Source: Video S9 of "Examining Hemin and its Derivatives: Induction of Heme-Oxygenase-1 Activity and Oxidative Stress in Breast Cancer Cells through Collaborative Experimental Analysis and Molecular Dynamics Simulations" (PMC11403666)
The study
The authors treat MDA-MB-231 triple-negative breast cancer cells with hemin, hemin-tyrosine or hemin-styrene and measure, among other things, intracellular reactive oxygen species (ROS).

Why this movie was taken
It belongs to the ROS series, in which cells are incubated 45 min with 25 µM DCF-DA, a dye that becomes green fluorescent when oxidised, then washed and filmed in phenol red- and serum-free medium. By file order this is the control with no compound and no dye. The frames carry no treatment label, so it could instead be the dye-labelled untreated partner. Single panel: greyscale transmitted-light image with the green fluorescence channel overlaid; display scaling is not stated. IncuCyte S3 imaging, one image per hour, printed clock 0 to 24 h. Scale bar 400 µm; field 0.75 x 0.75 mm.

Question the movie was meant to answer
What green signal, if any, do untreated cells without the dye give over 24 h, as a reference for the other conditions?

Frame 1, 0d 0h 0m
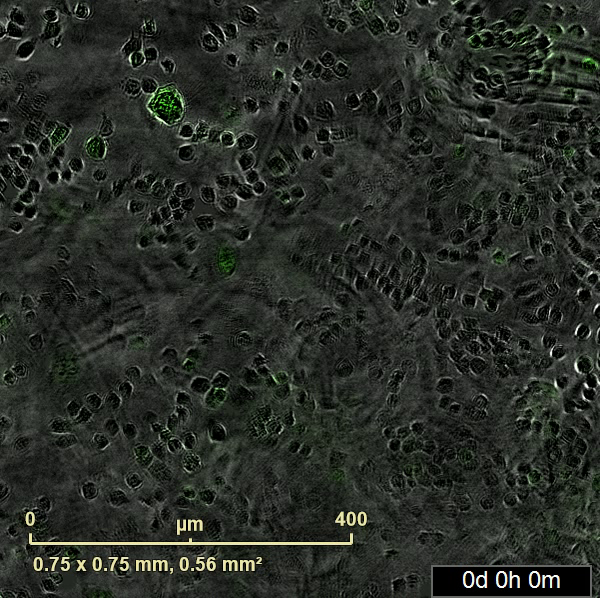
These are MDA-MB-231 cells, a triple-negative breast cancer line that normally adheres, spreads into spindle shapes and crawls. Their mitochondria and NADPH oxidases make superoxide and hydrogen peroxide, which catalase, peroxiredoxins and glutathione keep low. In dye-loaded cells, esterases strip the acetates from DCF-DA and hold back the product, which fluoresces once oxidised by radicals, iron or peroxidases, a broad rather than specific readout (PMC8147027). Heme iron can drive this oxidation, so the study needs a no-compound, no-dye baseline. If this is that control, the signal should be autofluorescence, chiefly oxidised flavins and lipofuscin-like granules.

The cells appear as compact bodies, roughly 15–20 µm across, lying singly or in clusters. The image is badly out of focus, which would hide thin lamellae, so it cannot tell whether they are poorly spread.

Most cells are dark in the green channel, but a scattered minority already emit, led by one roughly 45 µm body with granular signal. It may be a giant, probably polyploid cell, a tight clump or a dying cell resting there. Such uneven emission fits autofluorescence in large or dying cells, but unequal dye oxidation would look similar, so the signal cannot yet be read as ROS.

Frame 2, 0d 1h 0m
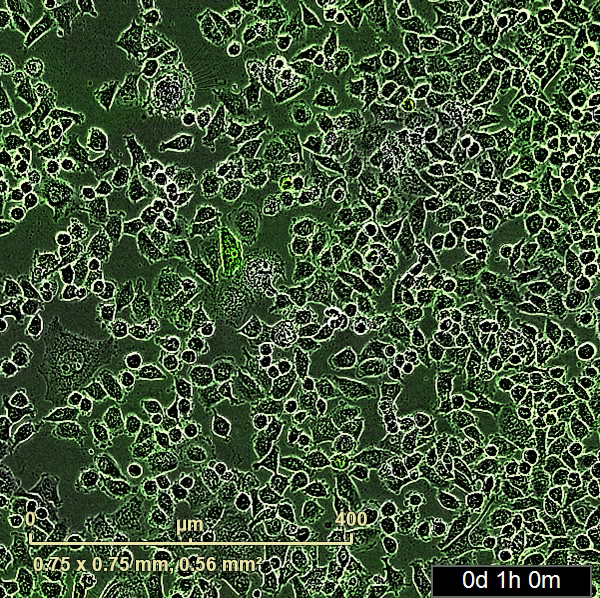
The cells are mostly attached and spread at 1 h: many are spindle-shaped or polygonal with ruffled edges, while round ones persist singly and in clusters. Focus has improved, so how much of this spreading is new cannot be told. The giant cell, about 65 µm across, is still partly pulled in: fine straight fibres radiate from its rounded body, resembling retraction fibres, the adhesive tethers left when a spread cell pulls back. Entry into mitosis or stress could cause that.

An elongated cell nearby still emits, more strongly than before, with dark, vacuole-like spaces inside, whereas the giant cell's distinct green signal is gone. A display change shared by both cells cannot explain these opposite directions. Lipofuscin should not vanish in an hour, so leakage (DCF is poorly retained in hepatocytes, PMC8147027), bleaching, or a bright, loosely attached body that has drifted off the giant cell are likelier. Cell-free gaps now also look green; riboflavin in the medium, leaked dye or altered focus and display could do this, so it is not evidence of rising ROS.

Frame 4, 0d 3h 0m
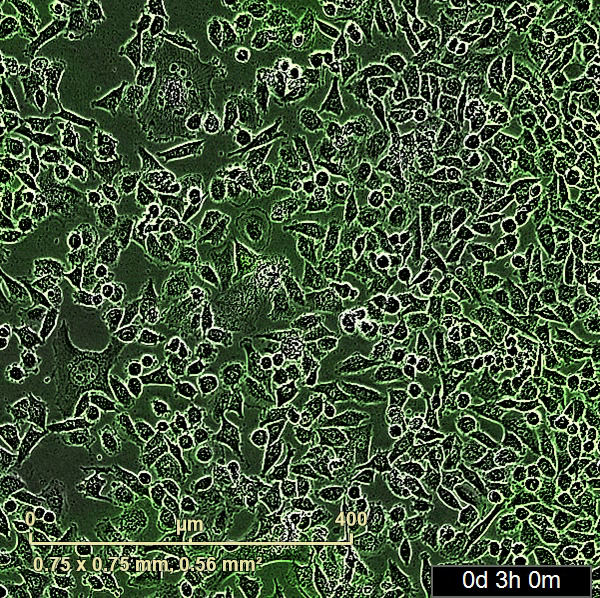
The cells are settling into a spread, adherent state, which fits recovery from handling: actin pushes lamellae outward while new integrin adhesions hold them and let myosin pull. More cells are now elongated, though many round ones remain. The giant cell shows this best, flattening within two hours from a rounded body into a sheet roughly 100 µm across with radial striations and vacuole-like spaces. It may be re-spreading along its old fibres. No daughters appear, so temporary rounding under stress now seems likelier than mitosis. Another large flat cell has formed a smooth concave edge beside a gap, as expected when contractile actin pulls between two anchored corners.

The green-emitting elongated cell has dimmed progressively as it changed shape, losing about two fifths of its displayed signal in two hours while the field as a whole hardly changes. The loss therefore belongs to the cell rather than to display scaling. Thinning, bleaching, leakage of residual dye or a shift in flavin redox state could each contribute. Nothing here indicates rising ROS.

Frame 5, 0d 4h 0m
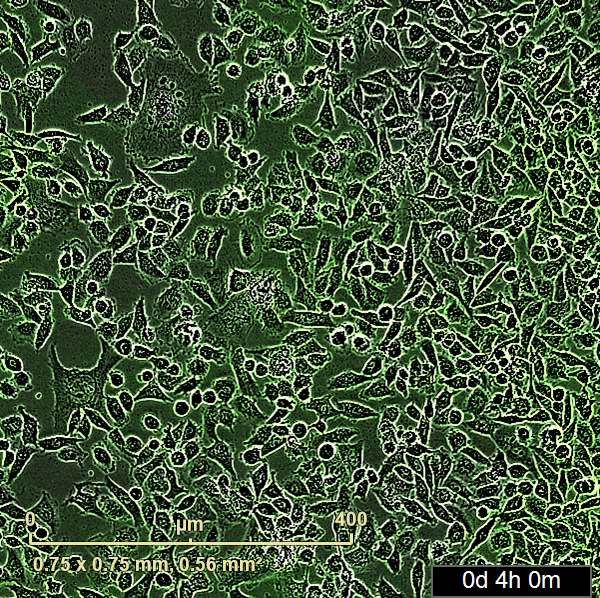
The cells have moved from spreading into remodelling their shape and neighbours, which suggests cycles of lamella extension, adhesion turnover and rear release. The concave-edged cell shows the contractile side: its arc persists, but its body has narrowed and its corners have drawn into slender horns, probably because myosin tension shortens the cell while the corner adhesions hold. The giant cell stays flat, with its vacuole-like spaces intact, so its spreading looks close to a plateau rather than another rounding event. Nearby, a long spindle has given way to a group of rounded bodies; retraction, mitotic rounding or arriving neighbours could explain this at hourly sampling. The whole field has shifted slightly, so common displacement is not migration.

The formerly emitting elongated cell is now more compact and fainter still. This weakens thinning as a sufficient explanation for its dimming, leaving bleaching, leakage or redox change possible. Gaps remain green, so background persists and there is no clear ROS rise.

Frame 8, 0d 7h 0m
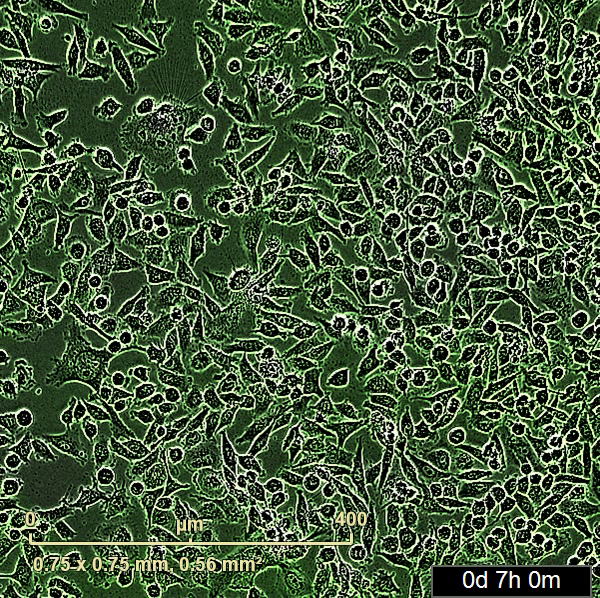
The cells are still crawling and remodelling their adhesions, and the giant cell now retracts from one side. It is broad at 5 h, pulls that side in by 6 h, and by 7 h has shrunk from roughly 130 by 105 µm to about 95 by 90 µm, losing more than a third of its area. Fine straight fibres fan out across the ground it left. Its opposite margin stays spread and ruffled, so actomyosin probably pulled in one side as adhesions there released, leaving membrane tethers attached. The cell stays flat and yields no daughters, so adhesion turnover fits better than mitosis, though stress remains possible.

The horned cell has lost its arc and become a compact, many-pointed star, probably because its anchored corners let go and new protrusions formed. Rounded cells persist and some sit in tight groups, but hourly images cannot separate division from loose attachment or death.

No cell brightens distinctly in green. The crowded edge is brightest until 6 h, then the field evens out while the gaps turn slightly greener, so background or illumination is likelier than rising ROS.

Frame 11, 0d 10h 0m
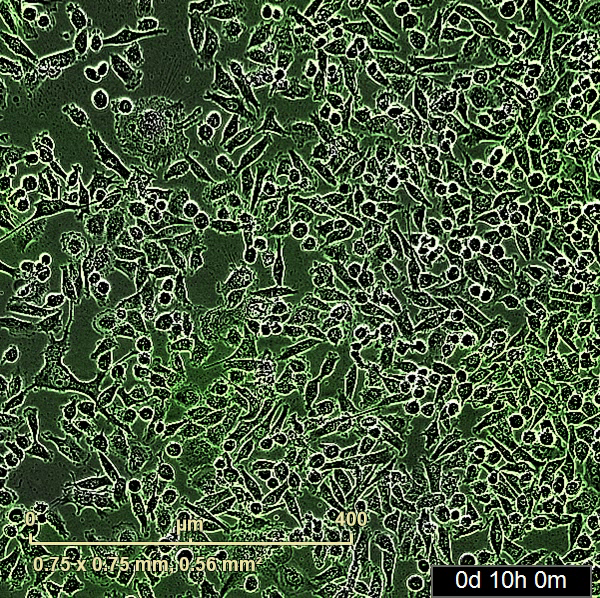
The giant cell has settled after its one-sided retraction: from 7 to 10 h it keeps nearly the same footprint, about 85–95 µm across. Its ragged margin smooths into a nearly circular sheet, with a granular centre ringed by vacuole-like spaces, so protrusion and contraction are probably close to balance around its edge. Its old fibres remain visible beyond that edge, so it has not refilled the ground it left. A steady, spread shape without division weakens lasting stress as the cause. The star-shaped cell has re-formed concave edges between long arms, suggesting that fresh adhesions again bear myosin tension.

Touching pairs of round, similar-sized cells are conspicuous, including two beside the upper gap. Recent division is likely for some, but hourly images show no cleavage, and chance contact remains possible. One lobed cluster could be blebbing or several cells.

A diffuse green patch appears over several cells near the lower-left crowd, ignoring their borders; out-of-focus material or background is likelier than rising ROS.

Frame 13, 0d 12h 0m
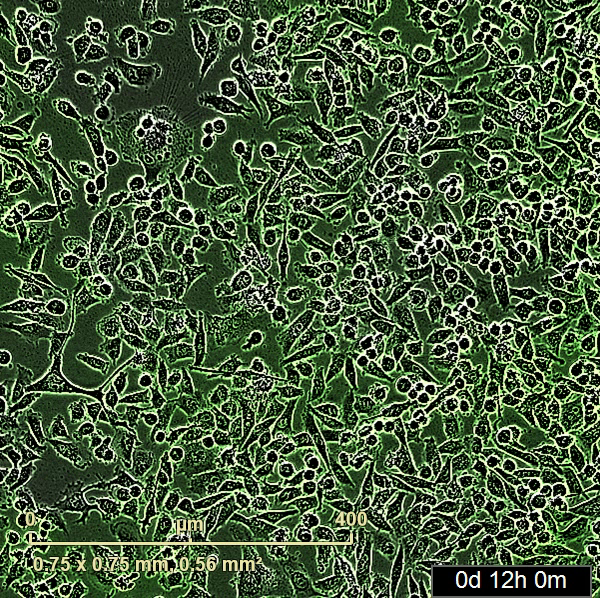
The large, many-armed cell is under growing tension: from 10 to 12 h its broad, granular body thins into a smooth, dark tripod, and the edges between its arms become deep concave arcs. Myosin is probably shortening the body while adhesions at the arm tips still hold. The arms now end among neighbouring cells, so cell contacts could carry some load too.

The giant cell stays spread at the same size. A cell that had stayed round beside it is replaced at 11 h by two smaller touching bodies at the same spot, probably a division, although no cleavage is caught. Small cells line the giant cell's upper edge at 11 h, and by 12 h round bodies overlie its granular centre. Neighbours have probably crawled onto it; engulfment is possible, but a single focal plane cannot show it.

One round pair by the upper gap stays rounded and becomes a three-body group, so it is not simply two daughters re-spreading as expected after division. Fresh lobed clusters appear elsewhere, with division and blebbing still unresolved.

The diffuse green patch extends toward mid-field at 11 h and persists, slightly dimmer, at 12 h. It still ignores cell borders and no cell lights up, so background remains likelier than rising ROS.

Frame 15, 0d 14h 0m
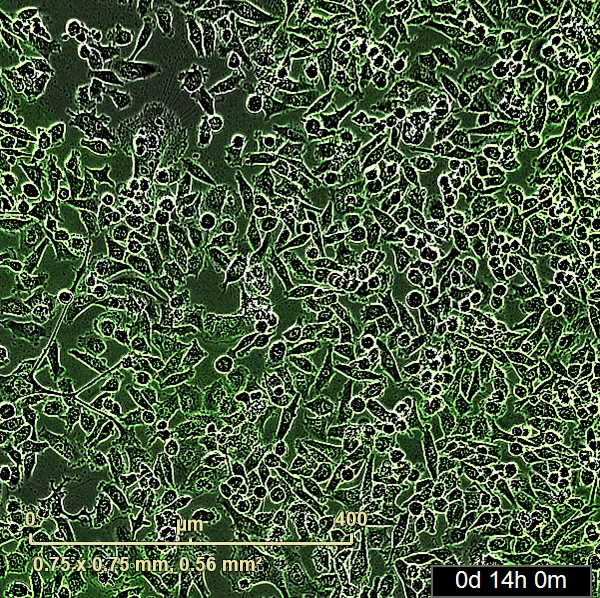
The tripod cell now slides its body along its own arms. It keeps its shape at 13 h, but by 14 h the body, with its paler centre, most likely lies about 35 µm nearer the left-hand anchor, and the two other arms have drawn out into long, straight threads that still meet at its edge. Myosin probably pulled the cytoplasm toward the firmer anchor while adhesions or neighbours held the other tips, so the cell redistributes its mass without losing its span. A neighbour moving into that corner is a weaker alternative. A round cell now sits on one thread, most likely a neighbour.

The giant cell remains spread. Round bodies still overlie it, and a column of neighbours covers part of its lower margin, so its edge there cannot be judged.

In the crowded area, one lobed cluster enlarges at 13 h and opens into a chain of rounded bodies by 14 h, favouring several cells over one blebbing cell. By the upper gap, the three-body group has loosened into a round cell touching an elongated one, so some rounding is reversible.

The diffuse green patch lingers, but no cell brightens distinctly, so there is still no evidence of rising ROS.

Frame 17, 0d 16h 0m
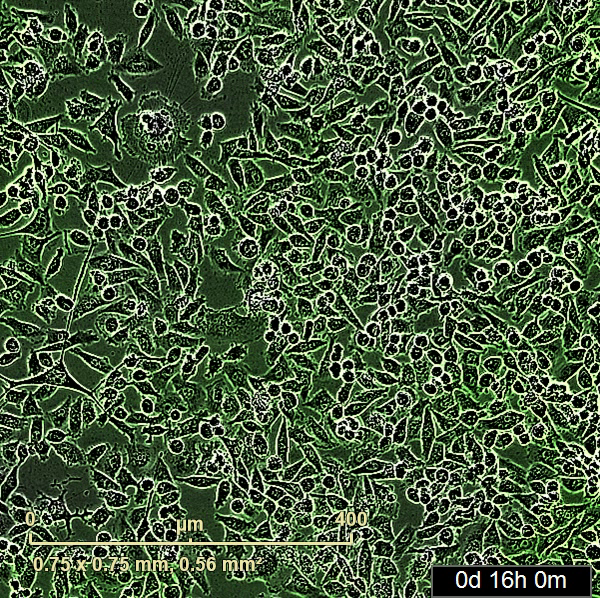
The tripod cell's body swings back toward the centre of its span. At 15 h it still lies near the left-hand anchor, reached by long threads; by 16 h a dark, concave-sided body sits about 40 µm back toward the old junction, with shorter, thicker arms to the left and lower right and a thin upper arm. Cytoplasm has probably flowed back along the arms as the pull at the anchors changed. This suggests its tension is adjustable, with myosin shortening balanced by arm-tip adhesions or neighbours.

The neighbours that covered the giant cell's lower margin have withdrawn by 15 h, exposing a nearly circular edge, and at 16 h it is a ruffled sheet about 85 µm across. Its centre is now compact and strongly granular, so the bodies there may have clustered or belong to its own cytoplasm.

In the crowded area, rounded cells form more conspicuous chains and small rosettes. Division, crowding and weakened adhesion are all possible. The group beside the upper gap has rounded again into about three bodies, supporting reversible rounding.

The diffuse green patch has largely faded by 16 h. No single cell brightens; gaps and crowd only vary diffusely, so ROS shows no clear rise.

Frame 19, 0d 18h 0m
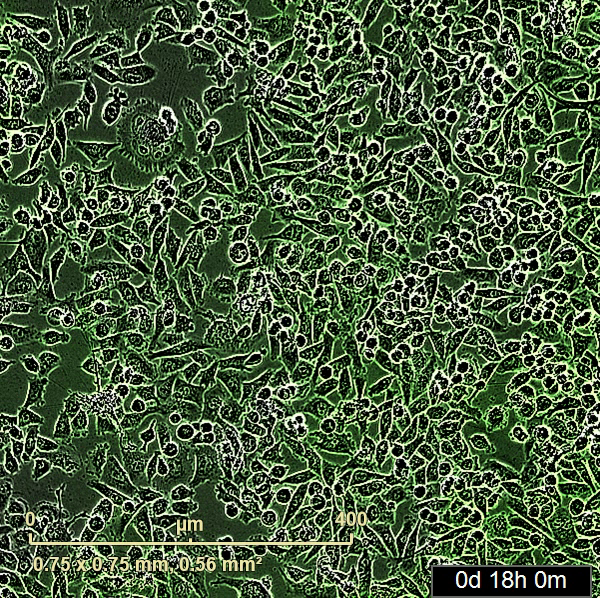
The tripod cell has finally lost its balance of tension. At 17 h it still spans its anchors, with its body shifted about 20 µm further right, but by 18 h its left arm is gone, leaving open ground. A granular mass about 65 µm across now lies near its former right-hand corner, with thin straight threads trailing back across the cleared ground toward the old anchors. These look like retraction fibres, so the left arm's adhesions probably failed and myosin pulled the cell to one side, as in the giant cell's retraction; death, or a different cell there, remains possible.

The giant cell stays broadly spread with radial striations. The bright bodies move from its centre to its upper right edge, uncovering vacuole-like spaces, so they are more likely neighbours crawling over it than its own cytoplasm.

Beside the upper gap, spindle cells now lie side by side, probably aligned by crowding and contact. In the crowd, rounded clusters keep rearranging without settling the question of division.

Green deepens diffusely toward the lower right, in gaps as well as cells, so it still does not indicate rising ROS.

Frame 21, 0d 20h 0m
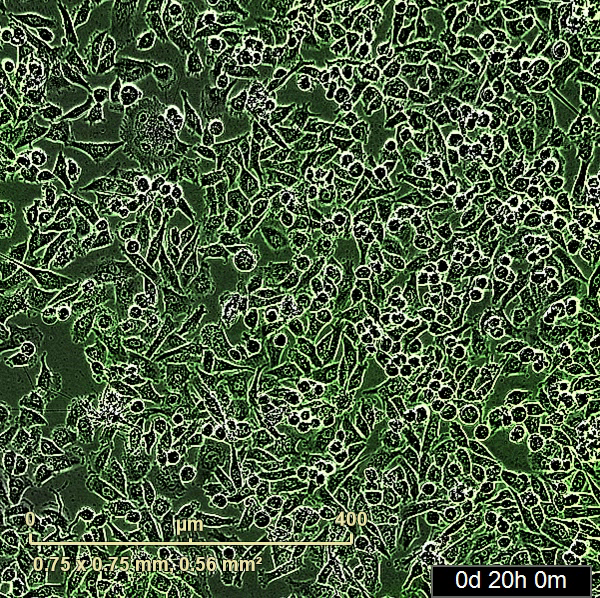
The cells keep pulling free of anchors and moving into open space, and a second cell now repeats the tripod's failure. At 18 h a dark, long-armed cell spans a gap near the upper right edge. By 19 h its broad arms are gone, and a straight thread roughly 50 µm long crosses the gap, lasting to 20 h. Myosin probably drew the body in while a tether stayed attached under tension.

The granular mass near the tripod's former corner stays put, with spiky threads. It neither re-spreads nor disperses, so slow recovery and death are both possible. The giant cell remains broadly spread, with fewer vacuole-like spaces visible and round neighbours still at its upper right edge.

Spindle cells crawl into the upper gap and partly fill it. Mid-field, a large granular round cell stays round for two hours without visible daughters, making ordinary mitosis less likely.

Green remains diffuse across cells and gaps, and no cell stands out, so there is still no evidence of rising ROS.

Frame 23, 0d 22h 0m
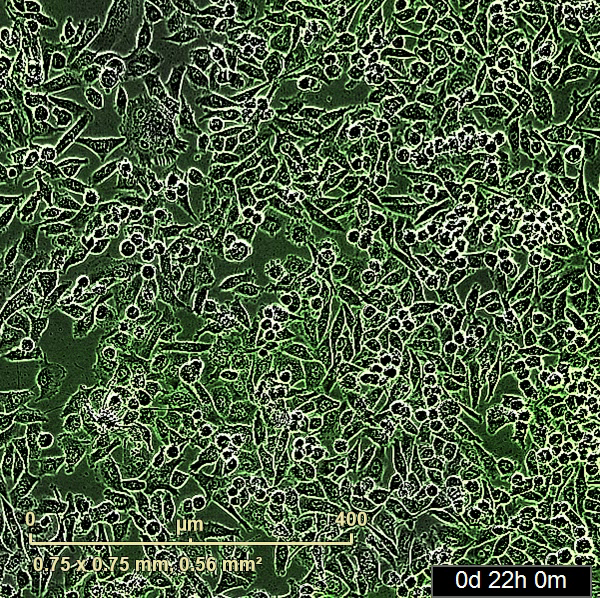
The rounded cells in the crowd are gathering into larger groups. Scattered small clusters at 20 h give way by 22 h to a continuous chain and a broad rosette, with long spindles between them. Loosely attached cells probably adhere to each other more readily than they spread on the occupied substrate, though division may add members; neither can be followed cell by cell.

Neighbours draw back from the existing mid-field gap, which widens to roughly 60–80 µm. Beside it, the large round cell is still round at 21 h and looks lobed at 22 h. Delayed division, blebbing or a neighbour touching it are all possible. The taut thread near the upper right persists at 21 h but is gone by 22 h, so the tether probably released.

The giant cell remains spread, and short radial bars mark its lower margin, suggesting tension on peripheral adhesions. Its round neighbours have left, supporting my view that they were separate cells. The granular mass keeps its place, now with a round body on it and curved margins alongside; whether it is re-spreading is unclear.

Green is strongest across the lower part of the field, beside the crowd and away from it, without distinctly emitting cells, so a ROS rise remains unsupported.

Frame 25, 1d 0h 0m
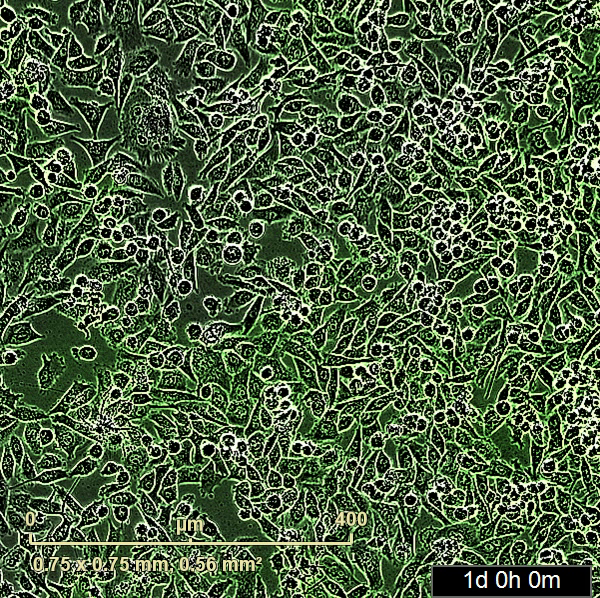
The rounded cells are consolidating rather than re-spreading. The continuous chain on the crowded side shortens and breaks by 23 h, and by 24 h compact, grape-like clumps have replaced it, while the broad rosette regroups beside them. Cell-cell adhesion under crowding probably holds these clumps together, though division may contribute and poor health is not excluded.

Elsewhere, attached cells keep crawling and contracting. Cells narrow the mid-field gap while another opens below it, and a faint flat cell in the left-hand gap shrinks to a ragged, compact body, probably by retraction. The giant cell stays spread but looks narrower, with a spiky lower fringe that suggests peripheral tension. The granular mass still has not re-spread. The large mid-field cell, lobed at 22 h, is smoothly round at 23 h, so a touching neighbour or transient blebbing now seems likelier than cleavage.

After 24 h, green remains diffuse across cells and gaps, with no distinct cellular rise. That suits a background reference, but without known display scaling it neither quantifies autofluorescence nor proves dye was absent.

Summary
MDA-MB-231 cells spread by pushing out actin-rich lamellae, anchor through adhesions, and pull with myosin until some anchors release. No molecule was labelled, so this mechanism is inferred from cell shape. The 0 h frame is out of focus. By 1 h most cells are attached and spread, and by 4 h they are remodelling shape and contacts. The giant cell spreads to about 10,000 µm² at 4 h, retracts from one side between 5 and 7 h leaving radial fibres, then holds roughly 5,000–6,000 µm² to 24 h, shrinking slightly at the end. A many-armed cell narrows to a tripod at 12 h, slides its body toward one anchor at 14–15 h and back at 16 h, then loses its span by 18 h. Spindle cells partly fill the upper gaps from 18 h, and cell-free ground falls roughly tenfold between 1 and 24 h; division probably contributes, but cells were not counted. Rounded cells gather into compact clumps, especially from 22 to 24 h. Cells thus stay motile throughout, with no field-wide collapse.

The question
The movie answers mostly. At 0 h a few cells emit distinctly, led by a body at the giant cell, whose signal is gone by 1 h; an elongated neighbour fades into the background by 4 h. Afterwards the signal is diffuse, covers cells and gaps, and shifts in patches, often brightest along the crowded edge or lower field. Mean green excess is the same at 1 h and 24 h, with no sustained rise attributable to ROS. By contrast, it rises about 1.7-fold over the same period in the dye-labelled movie treated with 8 µM hemin-styrene, and three other movies of the ROS series also rise, while the preceding file stays flat like this one. This favours a no-dye reference, with medium fluorescence and illumination as likely sources. The jump in overall green after 0 h occurs in all five other ROS movies examined, so focus or display probably causes it. Unknown scaling still prevents quantifying autofluorescence, and the early emitters could be autofluorescent or dye-bearing, so the treatment is not proven.

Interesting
First, the giant cell loses nearly half its area by one-sided retraction and then keeps a steady size for 17 h, leaving fibres on ground it never refills. Polyploid giant cells are known in this line after doxorubicin (PMC9960874), but polyploidy here is a guess. A DNA stain, live actin label and images every few minutes, with and without a ROCK inhibitor, would test ploidy and whether contractility sets the smaller size.

Second, the tripod's body shifts about 35 µm toward one anchor within an hour and about 40 µm back between 15 and 16 h, before its span fails. Sliding of one cell's cytoplasm along its arms is likely, but a neighbour could have entered the junction. Sparse membrane and cytoplasmic labels would follow one cell, and traction-force microscopy would measure load at its anchors.

Third, rounded cells form chains, rosettes and clumps, apparently without compound, and similar clumps form in the other ROS movies. Clustering is clear; its cause is not. Crowding, serum withdrawal, division or poor health could each contribute. Nuclear tracking, a death dye and comparisons across serum and seeding density would separate these, and show how much rounding in treated wells is baseline.

